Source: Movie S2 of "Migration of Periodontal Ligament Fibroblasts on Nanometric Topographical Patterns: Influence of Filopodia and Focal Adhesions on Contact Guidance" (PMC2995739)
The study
The authors make precisely defined nanopatterns in photoresist on glass by laser interference lithography, and test how the patterns affect attachment, spreading and migration of human periodontal ligament fibroblasts. The surfaces are non-patterned, continuous nanogrooves and discontinuous nanogrooves.

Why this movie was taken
It is the continuous-nanogroove condition of the migration assay (grooves 100 nm deep, 500 nm pitch); companion movies show the other two surfaces. Primary fibroblasts grown from explants of patients' ligament tissue were seeded at 1,000 cells/cm2 and kept at 37°C and 5% CO2 in a stage incubator. Single panel, phase contrast, no fluorescent marker, x10 or x20 objective (which one is not stated). Images were taken every 5 min for up to 24 h; the caption says 1 s of movie is 1 h of real time. The file has 141 frames. The time between seeding and the first frame is not stated. No clock, scale bar or groove-direction mark is seen in the frames checked.

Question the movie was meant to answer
How do the shape, position and movement of the fibroblasts change over time on this surface?

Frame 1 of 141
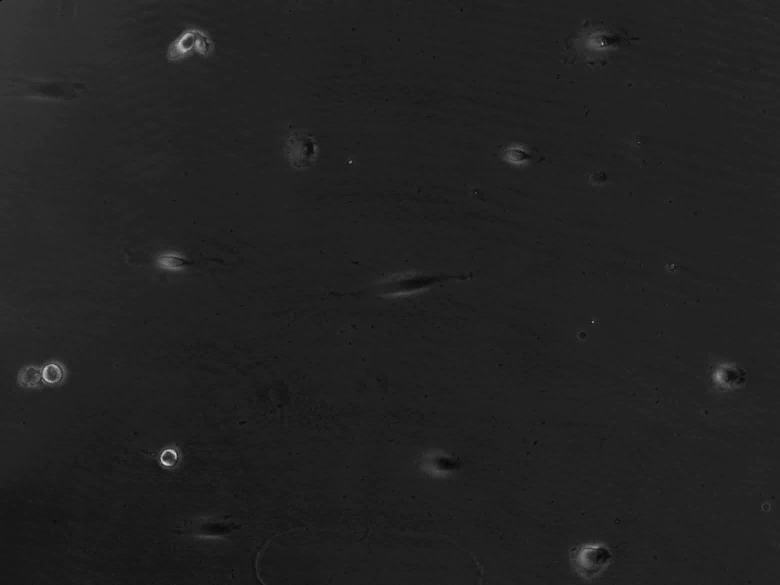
Periodontal ligament fibroblasts normally anchor tooth root to bone, pulling on and remodelling aligned collagen fibres, so they are used to directional surroundings. On a surface, fibroblasts grip adsorbed matrix proteins through integrins, push the edge out by actin polymerisation, and pull on maturing focal adhesions with actomyosin. In other fibroblasts, ridges favour adhesions and stress fibres along their length, and cells elongate and crawl that way (contact guidance). The experiment asks whether grooves only 100 nm deep, far smaller than the cell, can do this.

The population is now caught at mixed stages of attachment. A few cells are round and phase-bright, hence thick and barely spread: a lone one and members of two touching pairs. Others have a raised body within a thin, ragged skirt, as expected of early lamellar spreading. Several are already flattened spindles, the longest near the centre with fine processes at both ends. These spindles lie roughly parallel although far apart, so a shared substrate cue is more likely than neighbour contact; the grooves probably run along that axis, but it is unmarked. The round cells are probably late spreaders, though mitosis or poor health could look the same, and the pairs could be daughters or chance neighbours. Movement cannot yet be judged.

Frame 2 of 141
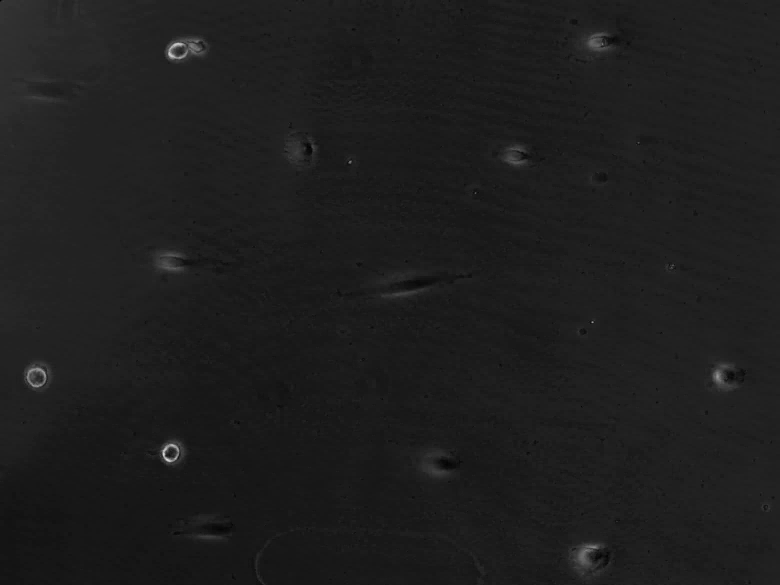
Adhesion now separates the population: the spread cells hold their places while the round ones shift. In the pair near the left edge, two touching cells now show as a single bright sphere lying between their former positions. One cell riding up over the other would put the sphere there; loss of one partner while the other rolled is also possible, and fusion is less likely. Any of these implies that only a few integrin bonds hold these cells. In the upper pair, one partner has become rounder and brighter and the other now looks smaller and irregular, so these cells are rearranging or losing their grip rather than spreading. The lone round cell has barely shifted and is still unspread.

The spindles keep their bodies and shared axis, as expected if established adhesions anchor them; crawling over one nominal 5 min step would be small anyway. Their faint processes vary in visibility, as does the thin skirt of the upper right cell, but a slight focus change could explain this, so I would not yet call it retraction.

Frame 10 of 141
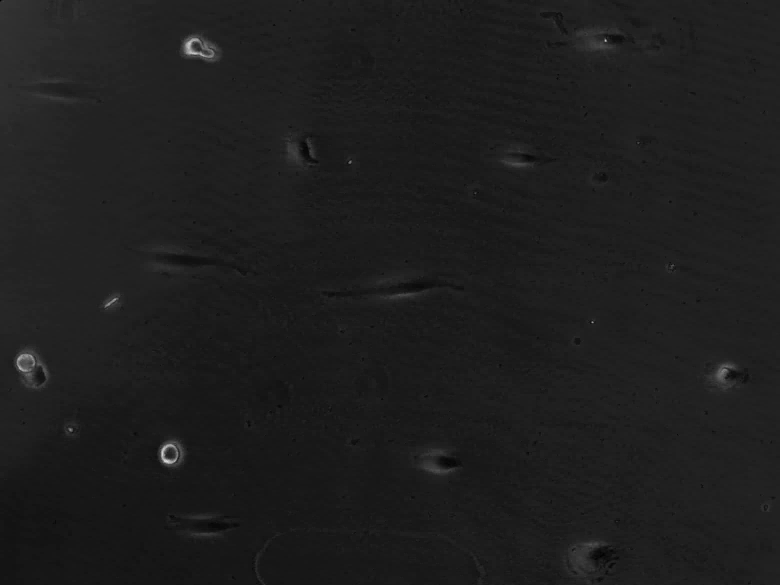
The fibroblasts are now spreading mostly along the shared axis, over a nominal 40 min. The raised bodies of the left-middle cell and the upper right-central cell have thinned into low, dark spindles, and the upper right cell has lengthened the same way. Growing adhesions and stress fibres along the grooves would explain this, though neither is visible. The central spindle has extended and thickened its left process while its right tip drew in a little, so its ends are remodelling more than its body is moving.

Guidance is not uniform: the cell above the left-middle spindle keeps a broad dark edge across the axis, and the lower right cell widens its ragged lamella without becoming a spindle.

In the left pair, a darker, irregular partner reappears beneath or beside the sphere, which supports stacking. The sphere shifts from side to side around it, so neither cell has spread firmly. The lone round cell remains unspread, and the upper pair is still bright and compact.

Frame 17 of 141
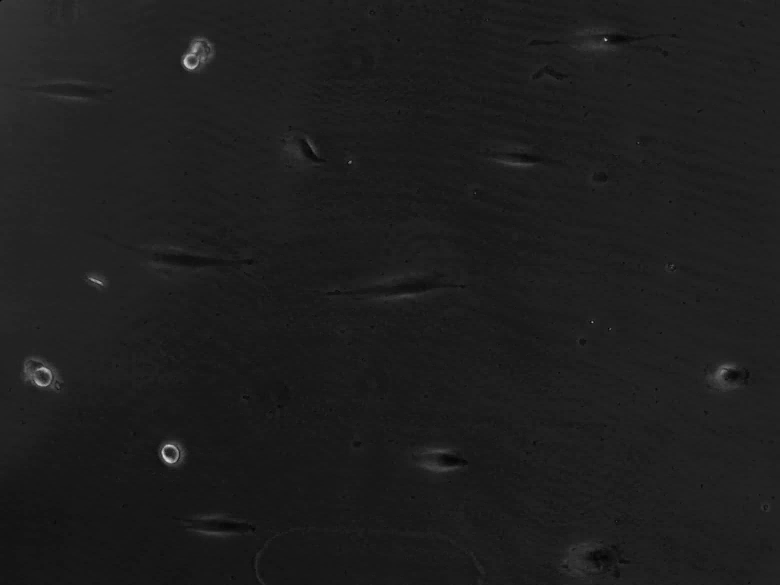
Elongation is now giving way to directed crawling in two fibroblasts. The lower left spindle pushed out its right end, then drew in its left, and its body ended further right along the shared axis. That order fits the usual cycle of actin-driven protrusion, new adhesion at the front, then actomyosin pulling the rear free, although none of these molecules is visible. The spindle near the upper left edge also slides its whole body to the right, and goes further. Most other spindles lengthen without much net travel: the upper right cell has grown long, thin processes at both ends, and the left-middle cell's bent right tip now runs straight along the axis. Balanced traction at the two ends would hold such bodies in place.

The cell above the left-middle spindle has swung its dark edge obliquely, so alignment may come later there. The lower right cell still spreads broadly.

In the left pair, the sphere passes from one side of its flattened partner to the other and back over it, supporting stacking and suggesting a weakly bound rider. The upper pair rearranges similarly, and the lone round cell stays unspread.

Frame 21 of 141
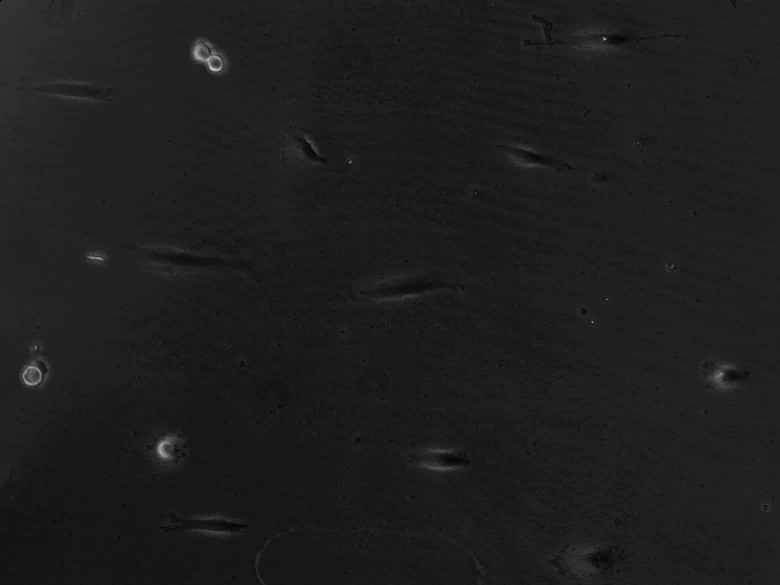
The lone round fibroblast has finally begun to spread, so it was a living late attacher. After staying spherical for the first step, it put out a thin skirt on one side, and its bright rim then opened into a crescent as the body flattened. This took about 15 min after a long delay, as expected once enough integrin bonds form for actin to push a lamella outward. It shows no clear alignment yet.

The spindles are remodelling at their ends. The central cell has drawn in its long left process while its right tip held, probably because adhesions on the left released under actomyosin tension. The lower left spindle has extended a forked left end and pulled in its right. This reversal weakens my reading of directed crawling: the axis seems to be guided, but the direction along it is not. The upper right-central cell extends rightward, slightly oblique to the axis.

In the left pair, the sphere still swings around its partner, and the upper pair remains rounded.

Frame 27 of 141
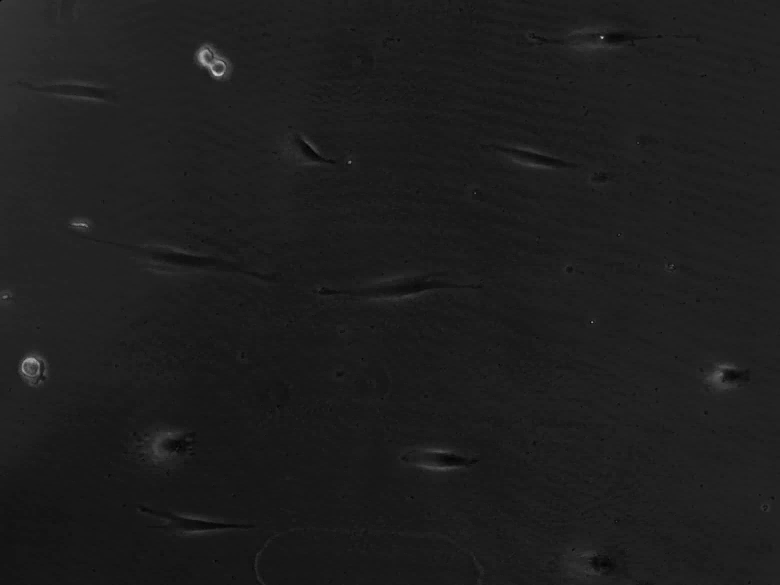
Bipolar extension now dominates, over a nominal 30 min: several fibroblasts push both ends out along the shared axis while their bodies barely move. The central cell has regrown a left process beyond its retracted position and lengthened its right tip, so the earlier withdrawal was temporary. The left-middle and upper right-central cells also stretch at both ends into thinner spindles. Guided adhesions could stabilise such protrusions, with opposed traction holding each body in place.

The lower left cell keeps its leftward reversal: its forked left end reaches further and its body edges that way, while the right end tapers like a tail but has not released.

The late attacher keeps flattening as its bright crescent fades. Short projections now appear at both its left and right edges, perhaps the first sign of alignment. The oblique cell above the left-middle spindle has bent its right tip toward the axis, supporting delayed alignment there.

Both rounded pairs remain weakly spread; the left sphere still circles its partner.

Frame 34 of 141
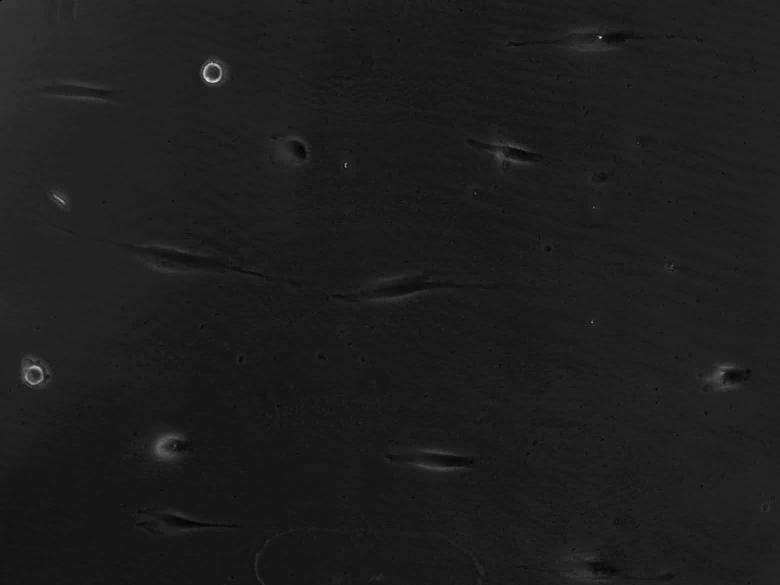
Spreading proves reversible over this nominal 35 min, and the failure shows the cell pulling. The oblique cell's right tip reaches a bright speck on the substrate, drags it a short way toward the body within one 5 min step, then lets go and vanishes, leaving the speck displaced; the cell becomes a compact body with a broad skirt. The late attacher likewise pulls in its skirt and side projections and regains a bright crescent. Both had seemed to be starting to align, so I read that too early; their young adhesions probably failed under actomyosin tension.

Where guidance holds, the cells travel. The upper right-central cell edges its left end forward, then sheds its right tail within about 10 min, and its body shifts left, as expected when a strained rear adhesion gives way. Just afterwards a floating clump settles against this cell. The lower left cell now draws in its tail and moves left behind its forked front.

The lower right cell, previously broad, sends a long process rightward and a fainter one leftward, so alignment can come late. The central cell's left process shortens and its right one extends as the left-middle tip approaches; contact is unclear.

The upper pair abruptly becomes one sphere: stacking or loss of one partner.

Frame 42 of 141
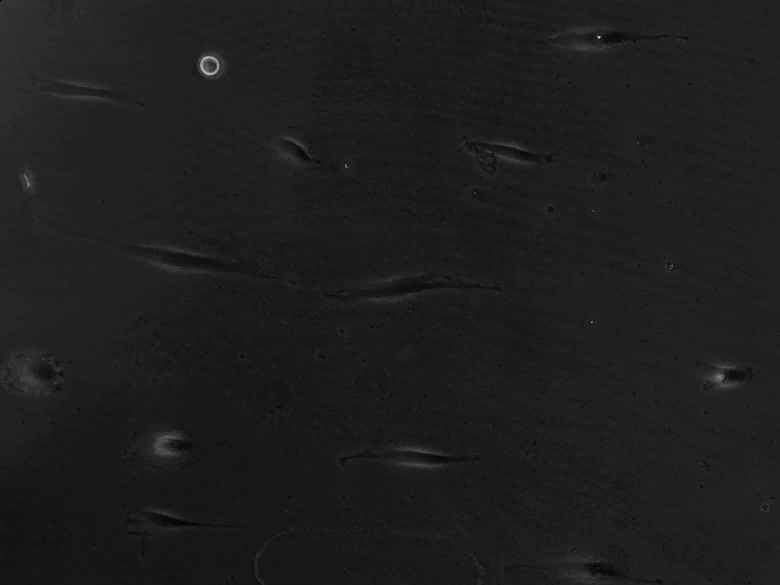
The long-stalled left pair finally commits to the substrate. The sphere stays bright at first, grows a skirt, then flattens into a broad, ragged-edged cell within about 15 min, as expected once integrin engagement lets actin push outward. It probably spread over or beside its partner, since I can no longer separate two bodies. This spreading is nearly round, so guidance seems to act after adhesion rather than before it. The upper sphere is still unspread.

Among the spindles, the one below centre extends a long left process and its body follows, while its right end lags and then stretches out again: protrusion-led crawling along the axis. The upper right cell steadily draws in its left process without body travel, and the oblique cell elongates again, though still at an angle.

The upper right-central cell keeps its axis-aligned shape. The netlike clump now hanging across the axis from its left end drifted in and stuck there, so it should not be read as a ruffled lobe made by the cell. The short rod at the lower left cell's front is probably drifting material as well, since it lay free of the cell one frame earlier. The left-middle and central tips stay close without clear contact.

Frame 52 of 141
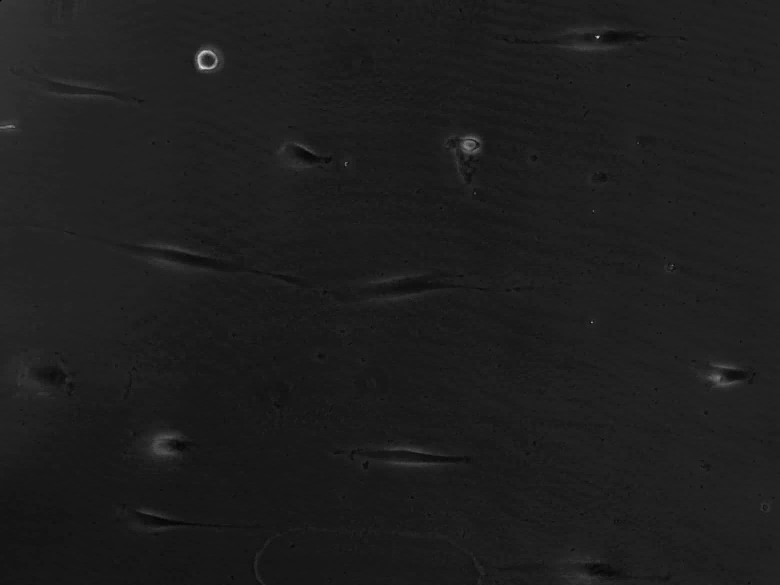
Losing the grip at one end collapses a spindle. In the upper right-central fibroblast, the right end shortens slightly for most of this nominal 50 min, then is lost within the last 10 min, and the body recoils left into a bright, compact mound. Rear adhesions probably failed under actomyosin tension while the left end held; early mitotic rounding is possible, but no division is visible. The stuck clump is carried with the body, so it is cargo and not an anchor. In contrast, the lower left cell keeps its long tail along the axis and reworks only its ragged front, edging left.

The upper right cell regrows its left process without body travel, and the central cell lengthens its right tip. The left-middle cell's right process reaches the central cell's faint left end, where they probably touch or overlap, with no clear recoil yet.

The former left pair flattens further, whereas the late attacher stays compact and the upper sphere remains unspread.

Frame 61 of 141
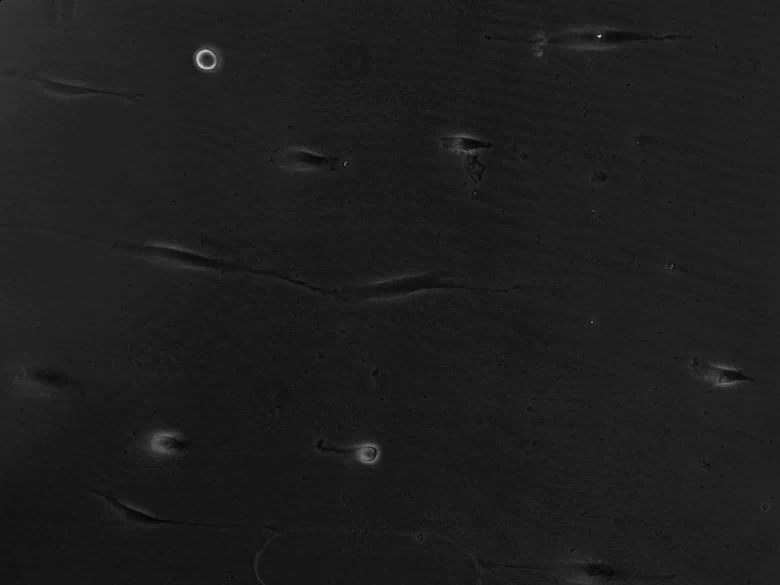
The spindle below centre loses its hold at one end and collapses into a sphere, in two phases. Its right end draws in steadily for about 35 min while the left tip advances, then the body rounds up within the last 10 min, leaving a left process with a swollen tip. Sequential failure of rear adhesions under actomyosin tension fits this order. Mitotic rounding is also plausible, since dividing cells often keep such attached fibres, but no division is visible.

The upper right-central cell shows that such collapse can be reversed: its mound re-flattens without dividing and regains tips along the axis, still carrying the stuck clump. This weakens my mitotic alternative there.

Alignment also arrives late in the former left pair: the body that had spread almost round narrows into a low, tapered shape along the axis, so guidance can reshape a cell after it has spread. The spindle near the upper left edge, which had drifted right earlier, now moves left and leaves its right tip in place.

The lower left cell crawls left, its front veering off the axis while its tail becomes a fine thread. The oblique cell swings closer to the axis. The left-middle and central cells stay joined end to end without recoil, so the contact looks stable, although phase contrast cannot show a junction. The upper sphere remains unspread.

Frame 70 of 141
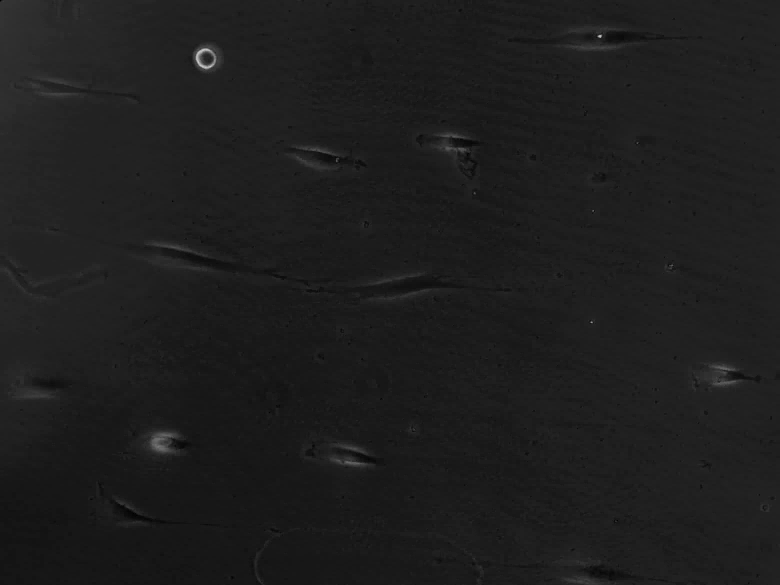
The fibroblast below centre recovers its grip, going from sphere to flattened mound within about 10 min and to an axis-aligned spindle over the rest of a nominal 45 min. It remains one cell, which argues against mitosis and supports recoil after rear adhesions failed. Its surviving left process probably kept it anchored, so re-spreading needed no slow new attachment.

The oblique cell likewise lengthens and narrows, extending its right end nearly along the axis. It again pulls in the bright speck it had tugged before, and this time takes it onto its body: a direct sign that its protrusions grip and haul. The upper right-central cell pushes its left end forward, and its body follows while the right end shortens, dragging the stuck clump: guided crawling resumes after its collapse. The spindle near the upper left edge keeps moving left, drawn out into a longer tail.

The joined cells' meeting point is less fixed than I said. Their continuous process resolves into two overlapping strands as the left-middle tip apparently slips back, suggesting sliding or partial release rather than a firm junction.

The lower left cell still points its front across the axis while its tail thins, and the former left pair stays aligned. The late attacher and upper sphere barely change. The bent strand appearing at the left edge shifts too abruptly for a crawling fibroblast and is probably drifting.

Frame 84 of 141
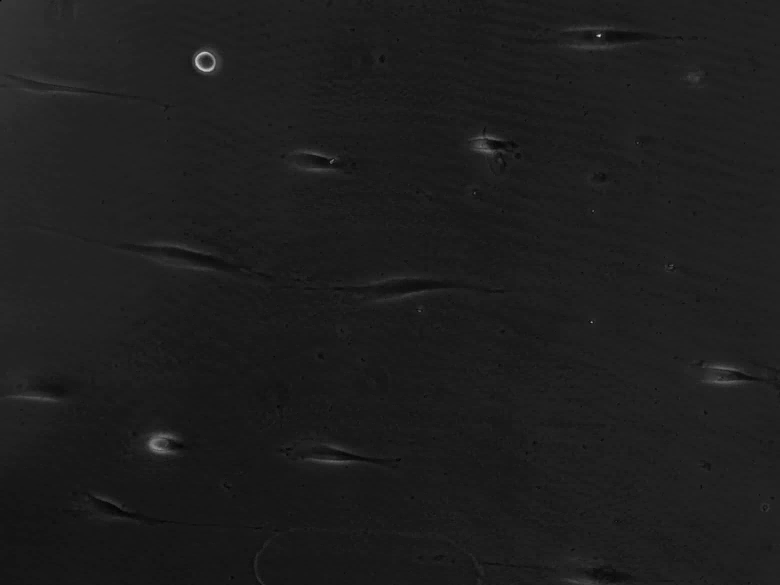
Crawling along the axis reverses again, this time in the upper right-central fibroblast. Its left end holds for about 30 min, pulls in sharply within 5–10 min, partly holds, then shortens again as the body moves right behind its advancing right end. Failed adhesions on the left could have handed the lead to the opposite end, so the grooves seem to set an axis without a fixed front. The stuck clump is carried along passively.

The oblique cell also loses its right process, after briefly lengthening it, and settles into a compact body with a rounded skirt. The spindle below centre instead extends both ends. The spindle near the upper left edge continues left and stretches a long, straight tail behind it, so here the rear adhesion holds.

The left-middle and central cells continue to separate: their strands thin, a gap seems to open, and the left-middle cell grows a long left process. This supports slippage or release over a stable junction.

The lower left cell edges left and its front swings toward the axis, while its tail stays long. The late attacher and upper sphere remain stalled. The bent strand sweeps across the field within minutes and vanishes, confirming drift.

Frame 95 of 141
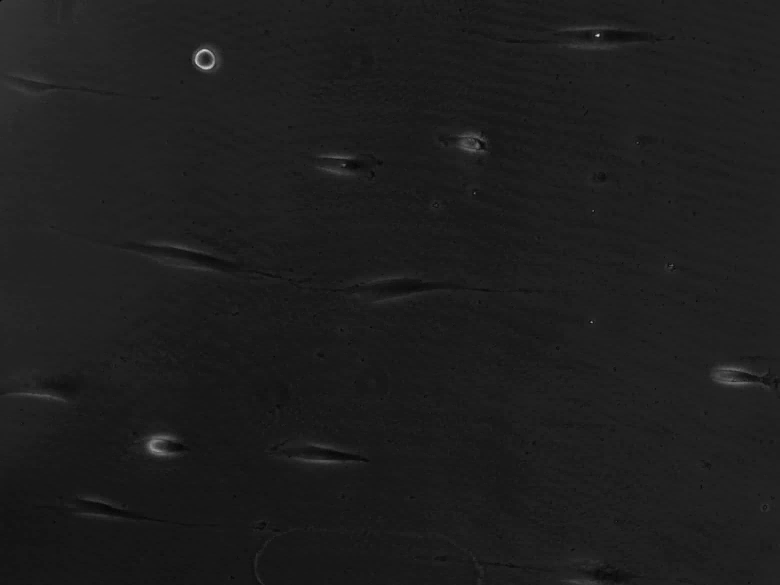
The upper right-central fibroblast reverses again. For about half an hour its body still creeps right while it grows a long left process along the axis. In the last 10 min it loses its right-hand hold, and the body jumps left into a bright mound. Two ends pulling against each other until the right adhesions fail under actomyosin tension would explain the slow stretch followed by the abrupt recoil. The stuck clump disappears from its side as it contracts. The right-edge cell similarly drops its left process and rounds up somewhat.

The oblique cell now crawls right behind a ragged front, narrowing and holding closer to the axis. Its thin left process appears only briefly. The spindle below centre edges left as its right end shortens, while the lower left cell's front finally lines up with the axis, so guidance can return after a detour. The spindle near the upper left edge crawls left toward the limit of view, its long tail still attached.

My view that the left-middle and central cells were steadily separating needs correcting: after a gap, the left-middle process reaches the central cell again, so contact is probably intermittent. The upper right cell regrows a long left process without body travel. The late attacher and the upper sphere remain stalled.

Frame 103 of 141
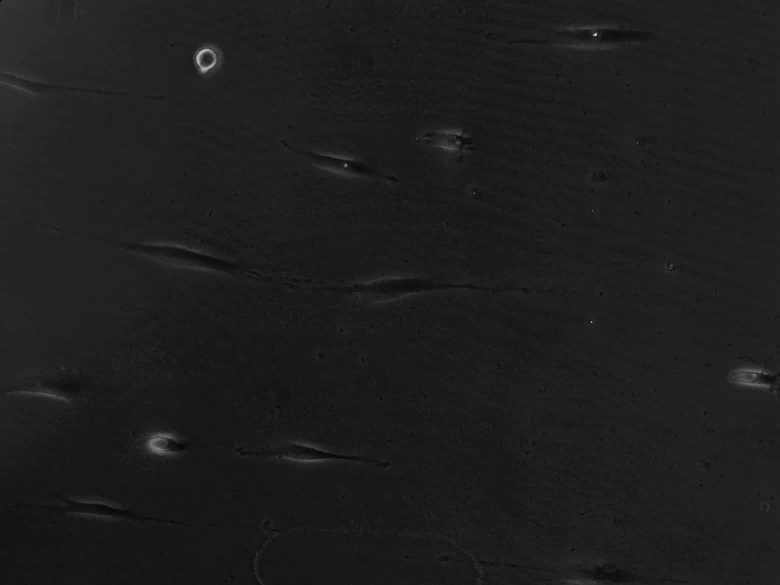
The oblique fibroblast has switched from crawling right to stretching at both ends. Over a nominal 40 min its ragged right end narrows into a single process, then a left process grows out and lengthens while the body stays put. The spindle below centre also extends both tips, mainly the left, and its body edges that way. Newly anchored ends pulling against each other would explain both shapes, and narrowing of the broad front supports delayed guidance in the oblique cell.

The upper right-central cell shifts left, pulls in its margins to become nearly round, then re-flattens and regains a short left extension within about 20 min. It again remains one cell, favouring adhesion loss and recovery over mitosis. The right-edge cell draws in its left end as its body shifts right.

The lower left cell extends its aligned front as its tail shortens. The spindle near the upper left edge carries its body almost out of view to the left, while a thread-like tail stays fixed behind it. The left-middle and central cells remain bridged by thin strands, and the late attacher is stalled. The upper sphere shows a small pointed bulge only at the end, perhaps a bleb or a first foothold.

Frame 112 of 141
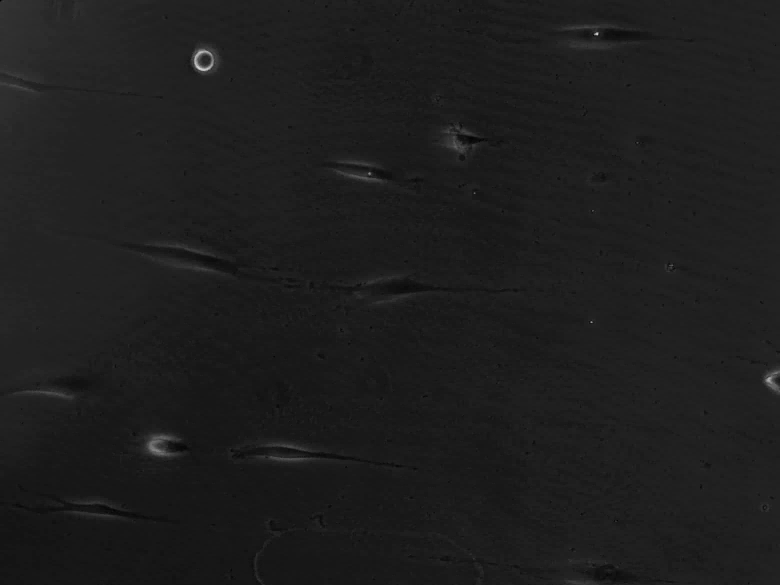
Rear release now drives rightward travel along the axis in several fibroblasts. The right-edge cell's left end snaps in and turns phase-bright within the first 10 min; after that it only creeps, so most of its step comes from the recoil. A tail adhesion probably failed suddenly, with an unseen front beyond the edge of view holding the other end.

The oblique cell starts to shorten its newly grown left process, then loses it within one 5 min step and slides right over the next half hour, so the balanced traction I inferred was brief. The upper right-central cell widens its left end while growing a pointed right one, then drops the left end within about 5 min, and its body follows the right tip: another reversal along the same axis. The short ragged bits beside it are probably stuck debris.

The spindle below centre lengthens at both ends while its body moves left. The lower left cell's aligned front splits into two prongs, one oblique, so its alignment was not final.

The upper sphere's bulge does not become a foothold, making a transient bleb likelier. The late attacher and the bridged pair change little.

